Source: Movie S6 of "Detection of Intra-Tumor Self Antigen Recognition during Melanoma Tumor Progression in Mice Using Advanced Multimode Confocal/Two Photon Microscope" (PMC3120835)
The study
The authors use intravital two-photon microscopy in anaesthetised mice, with cell analysis outside the animal, to study how transferred CD8+ T cells behave inside growing B16 melanomas. They compare T cells whose antigen is present in the tumor with T cells whose antigen is absent.

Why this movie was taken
It is an antigen control. OT-I T cells recognise the foreign antigen OVA. Here the tumor is MO4, a B16 line expressing OVA, labelled with YFP (green). Naive CD8+ GFP-OT-I T cells (3×10^5 transferred, shown in red) are imaged 7 days after transfer. The caption says representative T cell tracks are drawn in red. The view is a tilted 3D volume with a grid and XYZ axes. Small cyan spots at the left are not explained in the caption. No clock or scale bar is visible; the interval for this movie is not stated (mosaics in the study were generally taken every 80–120 s).

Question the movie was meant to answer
How do OT-I T cells move, and how do they behave relative to tumor cells, in a tumor that expresses their antigen?

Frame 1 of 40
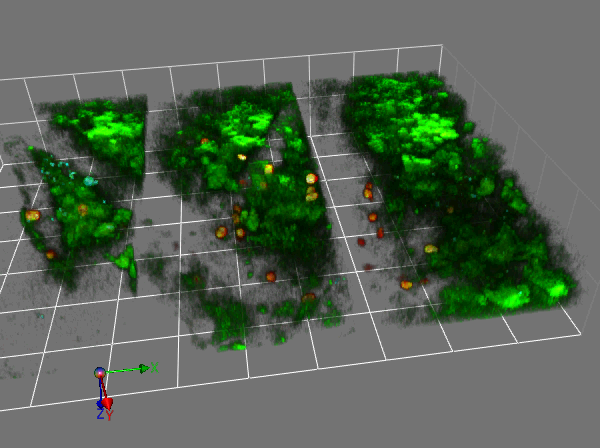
This is a melanoma under attack by T cells that can recognise it: MO4 cells make OVA, and OT-I CD8+ T cells carry a receptor for an OVA peptide presented on MHC class I. The OT-I cells were transferred naive. From other work, such cells are usually primed by dendritic cells in the draining lymph node, divide, become effectors and enter the tumor through its vessels. Seven days is enough for that, so those seen here are probably activated effectors, although the frame cannot show it.

A searching T cell is typically elongated and crawls quickly. Strong receptor engagement raises calcium, stops the cell and rounds it up against its target so it can deliver perforin and granzymes. The movie tests which behaviour dominates when antigen is present.

At the start, YFP-labelled tumor cells form dense nests, and roughly two dozen OT-I cells lie scattered or in small clusters, many along nest margins and in tumor-poor spaces, a few apparently among tumor cells. Most look compact and rounded, which fits arrest but does not prove it without motion. The tilted projection can make separate cells seem to touch, and some straight nest edges are probably mosaic-tile borders, not tissue boundaries. No killing can be judged yet.

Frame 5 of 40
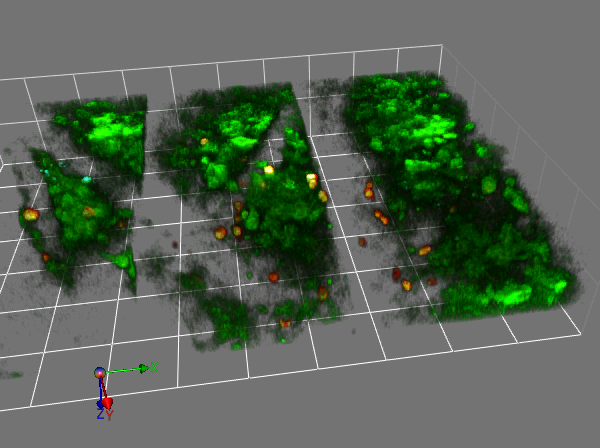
Most OT-I cells are holding position, which strengthens the arrest reading: the compact cells along the central nest and several in the tumor-poor strip beside it shift by less than about one cell diameter. If frames are 80–120 s apart, this spans roughly 5–8 minutes, long enough for a freely searching T cell to cross several cell lengths. Sustained TCR signalling on OVA peptide–MHC probably holds them, though tight matrix or loss of motility would look similar.

A minority still crawl. One cell at the nest margin separates from its neighbour and settles slightly farther along the edge. In the strip, two cells draw together until they touch, while a dim cell crawls more than three cell lengths in about three frames and stops beside a stationary cell, so this tissue does allow free crawling close to arrested cells. These meetings could reflect shared antigen-presenting cells, which are unlabelled here, or chance.

One small bright cell beside the gap above the central nest fades as that gap slowly widens, so a drift in imaged depth is likelier than loss of the T cell or of tumor. No killing is evident.

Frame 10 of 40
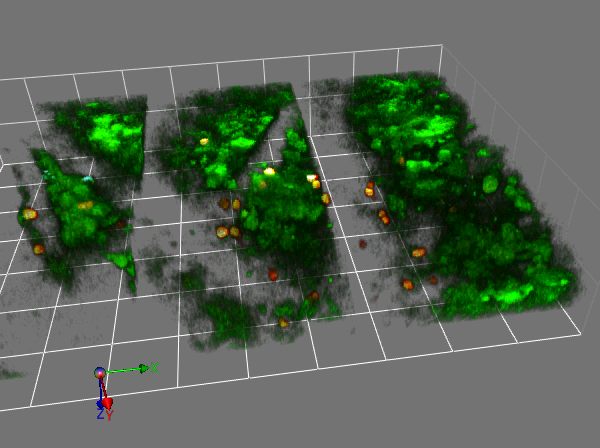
The OT-I cells are arrested but not inert: most stay anchored while they change shape or make short excursions. The group along the margin of the central nest and the pair farther up the tumor-poor strip have now held position through both intervals, so their contacts, if that is what they are, outlast brief scanning. Just below that pair, two touching cells pull apart by about a cell length and then close up again, and a cell beside the neighbouring nest stretches and shortens with little net travel. Such tethered motion fits an active actin cytoskeleton restrained by TCR and integrin adhesion, and argues against simple loss of motility, though physical confinement could look similar.

A few cells remain mobile. The dim cell that had crawled to a stationary cell stays close to it for about three frames in all, then backs away by about three cell lengths and fades, probably by changing depth. Cells on the other flank of the central nest rearrange into two loose pairs. The gap above the central nest keeps widening gradually, as a slow depth drift would produce, and no killing is visible.

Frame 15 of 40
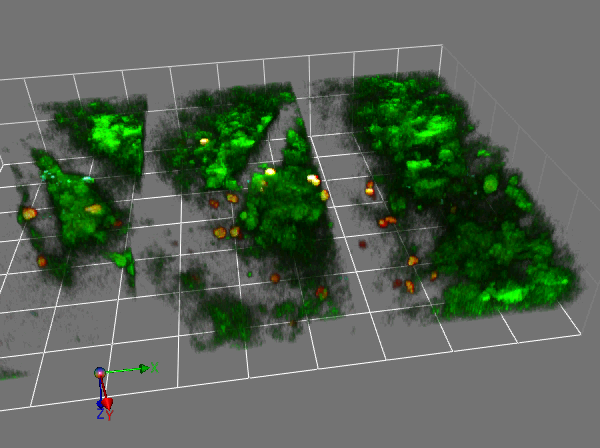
The two behaviours now coexist side by side: stable arrest at some sites, while nearby OT-I cells keep crawling or probing. The cells along the central nest margin and the upper pair in the tumor-poor strip hold position for a third interval, which favours sustained adhesion, probably through TCR and LFA-1, over chance pauses. Just below, the two touching cells turn around each other, draw into one compact outline and spread apart again without leaving the site, so their cytoskeleton remains active while something local retains them.

Farther down the strip, a dim OT-I cell appears where the earlier visitor faded, crawls back along the same path over about three frames and stays beside the same anchored cell. It is probably the same cell making a second visit. Antigen on an unlabelled presenting cell or local chemokine could draw it back. The cell that had been stretching at the neighbouring nest's edge also leaves the nest and settles in the strip near this site, so contact beside tumor did not hold it.

On the central nest's other flank, the upper pair loosens while the lower pair stays together. No tumor-cell death can be identified.

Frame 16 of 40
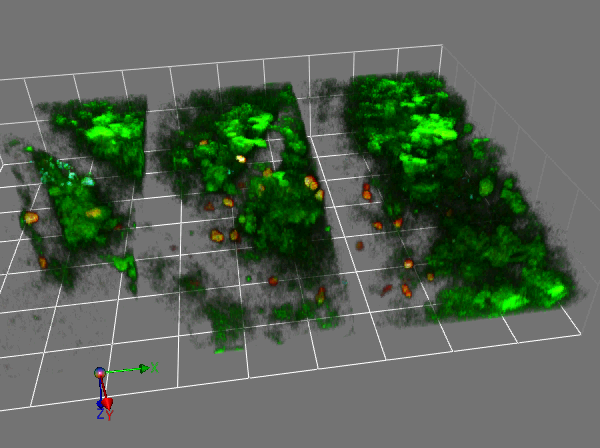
The OT-I cells keep the same mix of arrest and local crawling, although the tissue itself jumps in depth or position in a single frame. Tumor nests change pattern together and return close to their appearance at the start, undoing the slow drift since then, so refocusing or a tissue movement is likely. The tumor signal closing part of the gap above the central nest is therefore not growth, and lost signal is not killing. The bright OT-I cell beside that gap is back in the place where one faded early on; it had probably stayed there all along, just outside the imaged depth.

Relative to their neighbours, the margin cells and the upper pair in the tumor-poor strip stay together, supporting stable contacts. Below them, the two touching cells separate again by about a cell length. The dim cell that had come back to an anchored cell stretches and starts to pull away after about four frames, so its second visit also looks short. Elongation suggests renewed actin-driven crawling, perhaps because too little antigen or adhesion holds it.

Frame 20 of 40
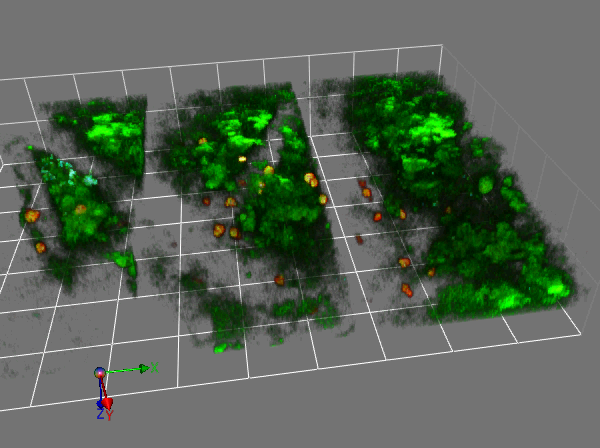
The OT-I cells continue to be held locally, and the contrast between anchored and moving cells sharpens. On the central nest's tumor-poor side, two of the margin cells stay pressed together, while the third, which the jump had brought close to them, moves back to about its earlier spacing. Each margin cell thus returns to its own site, which suggests that the nest or an unlabelled cell holds each one, rather than the T cells holding each other. The upper pair in the strip loosens slightly. The two cells below move farther apart, mostly in the first step, and then settle separately more than two cell lengths apart, center to center, so their earlier contact has ended.

The dim cell that had stretched away from its anchored neighbour fades almost at once and shows only faintly again near the far end of its path, while that neighbour stays visible, so it is probably moving at the edge of the imaged depth. In the leftmost nest, one elongated cell moves more than a cell length and rounds up, perhaps scanning and then re-engaging antigen. The gap above the central nest begins to widen slowly again; no killing is identifiable.

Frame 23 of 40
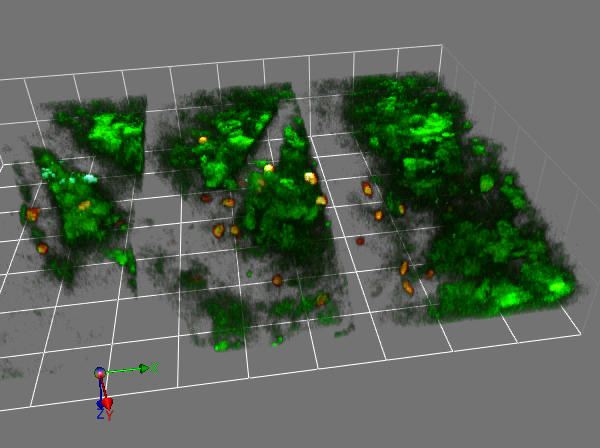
The OT-I cells stay anchored overall, with shape change and short moves around their sites. Along the central nest's tumor-poor side, two margin cells are pressed into one outline and the third holds its own place nearby while beginning to stretch over the nest edge, so separate retention continues. The upper pair in the strip closes within about a frame into one elongated outline. Its earlier loosening was therefore not a departure, and something local probably still retains both cells.

Near the strip's lower end, a compact cell stretches over two to three frames toward an elongated neighbour, narrowing the gap without touching. This is probably actin-driven probing, perhaps with its rear still adherent. A dim OT-I cell grows clearer in the tumor patch below the central nest, by crawling or by rising into view.

The bright cell beside the gap above the central nest fades as nearby tumor signal also recedes, just as it did early in the movie, which supports the depth-shift reading. The reopened gap is thus not evidence of killing.

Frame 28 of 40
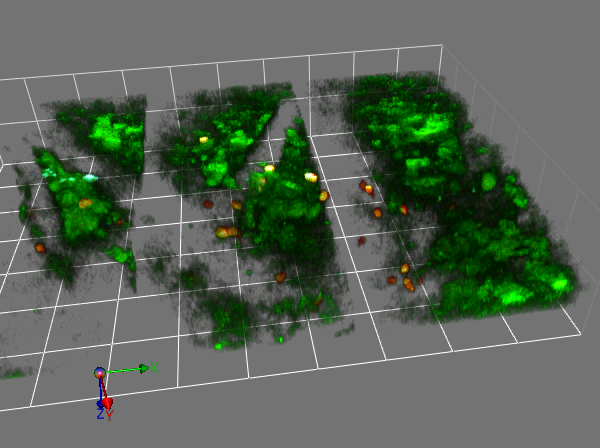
The OT-I cells remain locally retained, while a few are still crawling. The third margin cell of the central nest stretches about a cell length over the nest edge and returns within about four frames, a tethered probe of the tumor. In the tumor-poor strip, the upper pair opens again into two adjoining bodies without leaving its site, so its merged outline was close apposition. Lower down, the cell that had stretched toward its neighbour retracts and rounds up over about two to three frames, still beside it.

Two dim cells come near this lower pair. One approaches from the tumor side, then dims. On the opposite side, a cell on the earlier visitor's path approaches, backs off by about a cell length and approaches again, so it is probably that same cell returning. A shared unlabelled antigen-presenting cell or local chemokine could draw it.

On the central nest's far flank, the lower two cells close their gap and stay touching for about three frames, while one cell above moves toward the nest. At the leftmost nest, a bright OT-I cell fades as the shared drift passes its earlier extent, so depth change is likelier than loss. No killing is identifiable.

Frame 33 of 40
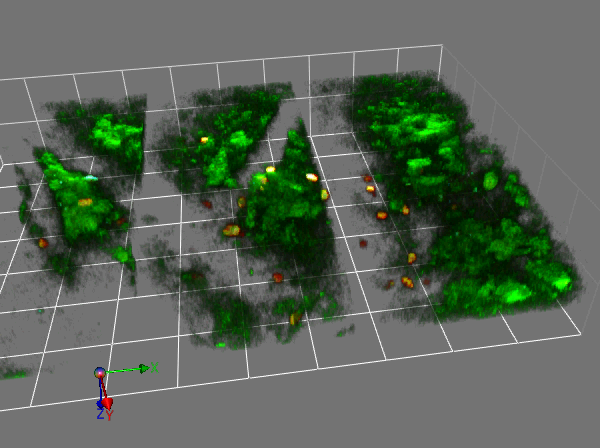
The OT-I cells still work from fixed sites, but some local groupings are changing. The central nest's margin cells hold position again, as does a cell overlying the leftmost nest, which shifts by only about a cell length. In the tumor-poor strip, the upper pair separates in one step to about a cell length, center to center, with neither cell leaving the area, so retention does not depend on unbroken contact between the two.

In the lower strip group, the upper cell stretches alongside its neighbour for about two frames, then pulls away toward the tumor by about a cell length and shortens. This looks like actin-driven release after several frames close together, perhaps as adhesion or antigen signalling weakens. The dim visitor backs away, nearly fades and returns once more to the anchored lower cell.

On the central nest's far flank, one cell moves to the edge and elongates along it, while the pair below draws closer and edges nest-ward. In the lower tumor patch, what is probably one dim cell crawls more than two cell lengths and brightens, so some cells do travel over tumor. The nests persist without identifiable killing.

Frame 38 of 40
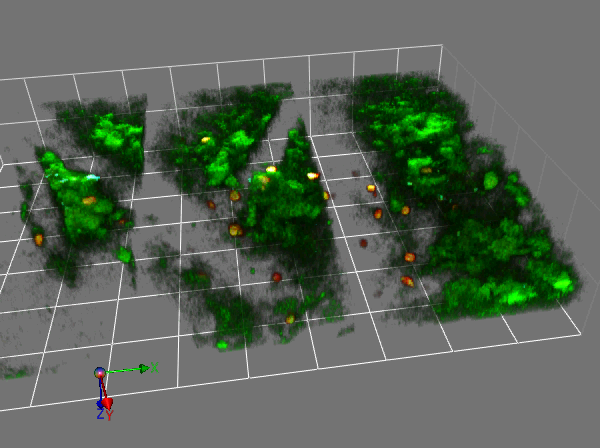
The OT-I cells are still mostly arrested, but even a long-held cell can shift its site. In the upper pair of the tumor-poor strip, the upper cell stretches, crawls about a cell length over about two frames and dims, then stops roughly two cell lengths from its partner, which stays put. Its hold was prolonged but not permanent, perhaps because antigen signalling or integrin adhesion waned, although its dimming means that part of the move may be in depth.

At the strip's lower end, the dim visitor elongates, withdraws along its usual path and nearly fades. The dim cell on the other side disappears, probably by changing depth. The two brighter cells remain, one more compact. The visits are short but probably repeated by one cell, which looks less like passing search than like a cell drawn back to one place.

On the central nest's far flank, the cell elongated along the edge rounds up slightly away from it, so that edge contact was short, while the compact pair below stays. A dim OT-I cell becomes visible within the far tumor nest and remains there. The nests persist, with no identifiable killing.

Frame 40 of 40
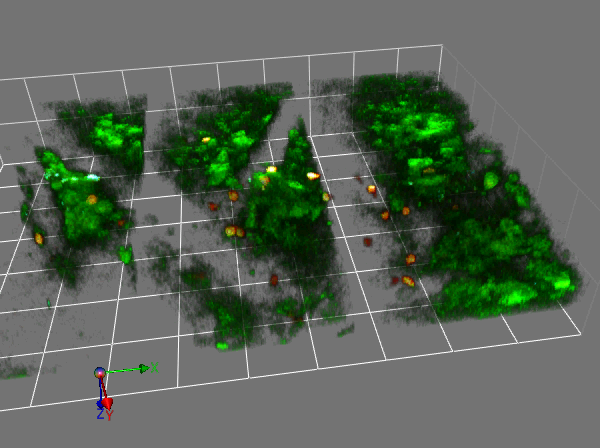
By the end, most OT-I cells are still confined to their sites, with active movement around them. On the central nest's far flank, the compact pair opens into two adjoining bodies without leaving, so the contact persists as the cells rearrange. In the tumor-poor strip, one elongated cell rounds up and moves a little under a cell width toward a stationary neighbour, mostly in the first step, which takes it back to about its place at frame 33. The dim upper cell of the former pair lingers within about two cell lengths of its partner, so it has shifted rather than left.

At the strip's lower end, a dim cell brightens and closes on the anchored lower cell along the path used before. It is probably the repeated visitor again. The clearer cell in the lower tumor patch dims, probably by changing depth.

Across the movie, prolonged but reversible arrest fits OVA recognition through the TCR, on tumor or unlabelled presenting cells. Attributing it to antigen needs the antigen-free comparison. The nests persist without identifiable killing, though a short recording cannot exclude it.

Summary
OT-I CD8+ T cells probably entered this OVA-expressing melanoma as effectors primed elsewhere. Inside it, TCR engagement by OVA peptide–MHC can stop crawling and stabilise adhesion. If frames are 80–120 s apart, the movie spans roughly 52–78 minutes.

From frames 1 to 15 (about 19–28 minutes), most OT-I cells held compact positions along the central nest and in tumor-poor tissue, while a minority crawled, one of them leaving a nest edge for the strip. From 15 to 28, most held cells stretched and retracted without leaving their sites, although one touching pair parted for good around 16. Through the movie, what is probably one dim cell shuttled to and from the same anchored cell. Between 33 and 38 a cell of the upper strip pair moved about a cell length away and stopped, so even prolonged arrest can loosen. At frame 40 most cells were still confined.

Tumor signal drifted together from 1 to 15, jumped back toward its starting pattern at 16, then drifted again beyond its earlier extent until about frame 30. Shifts in imaged depth, rather than growth or killing, probably explain this, and why two bright T cells faded.

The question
The movie answers partly. Most OT-I cells move little and stay locally confined, many at nest margins or in tumor-poor tissue and fewer apparently over tumor. Cells bright enough to follow moved a median of less than half a cell diameter over ten frames, and nearly nine in ten of those moves stayed under one diameter. Frames 12–31 show tethered shape changes, and 34–36 a longer-held cell shifting. This fits antigen-induced arrest; in OVA-expressing pancreatic tumors, OT-I cells arrest more than in OVA-free controls (PMC9913970).

Direct tumor contact is unproven, because projection can superimpose cells and antigen-presenting cells are unlabelled. No killing is identifiable. Speeds cannot be calculated without a stated interval and scale, and attributing arrest to OVA here needs the antigen-free comparison.

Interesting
First, many arrested OT-I cells sit in tumor-poor tissue rather than against bright nests. Unlabelled macrophages or dendritic cells presenting OVA may hold them, or tumor cells that lost YFP, or dense matrix. The position is fairly certain, the cause is not. Labelling CD11c+ cells and collagen, and blocking the OVA peptide–MHC complex, would separate these.

Second, a dim OT-I cell approaches the same anchored cell again and again along one path (frames 4–6, 12–15, 24–25, 28, 32–34 and 40). A hidden presenting cell or chemokine source could draw it back. I am confident of the repeated approaches but only moderately sure that it is one cell, because it fades between visits. Deeper stacks, single-cell photoconversion and labelled presenting cells would test it.

Third, a cell held beside its partner for most of the movie shifts away (34–36) and stops again nearby, while the partner stays. Falling TCR signalling, inhibitory receptors or target loss could release it; this is a single event in a dim cell, so confidence is low. Calcium reporters and PD-L1 blockade would show whether signalling drops before release, and a tumor-cell death reporter whether release follows killing.

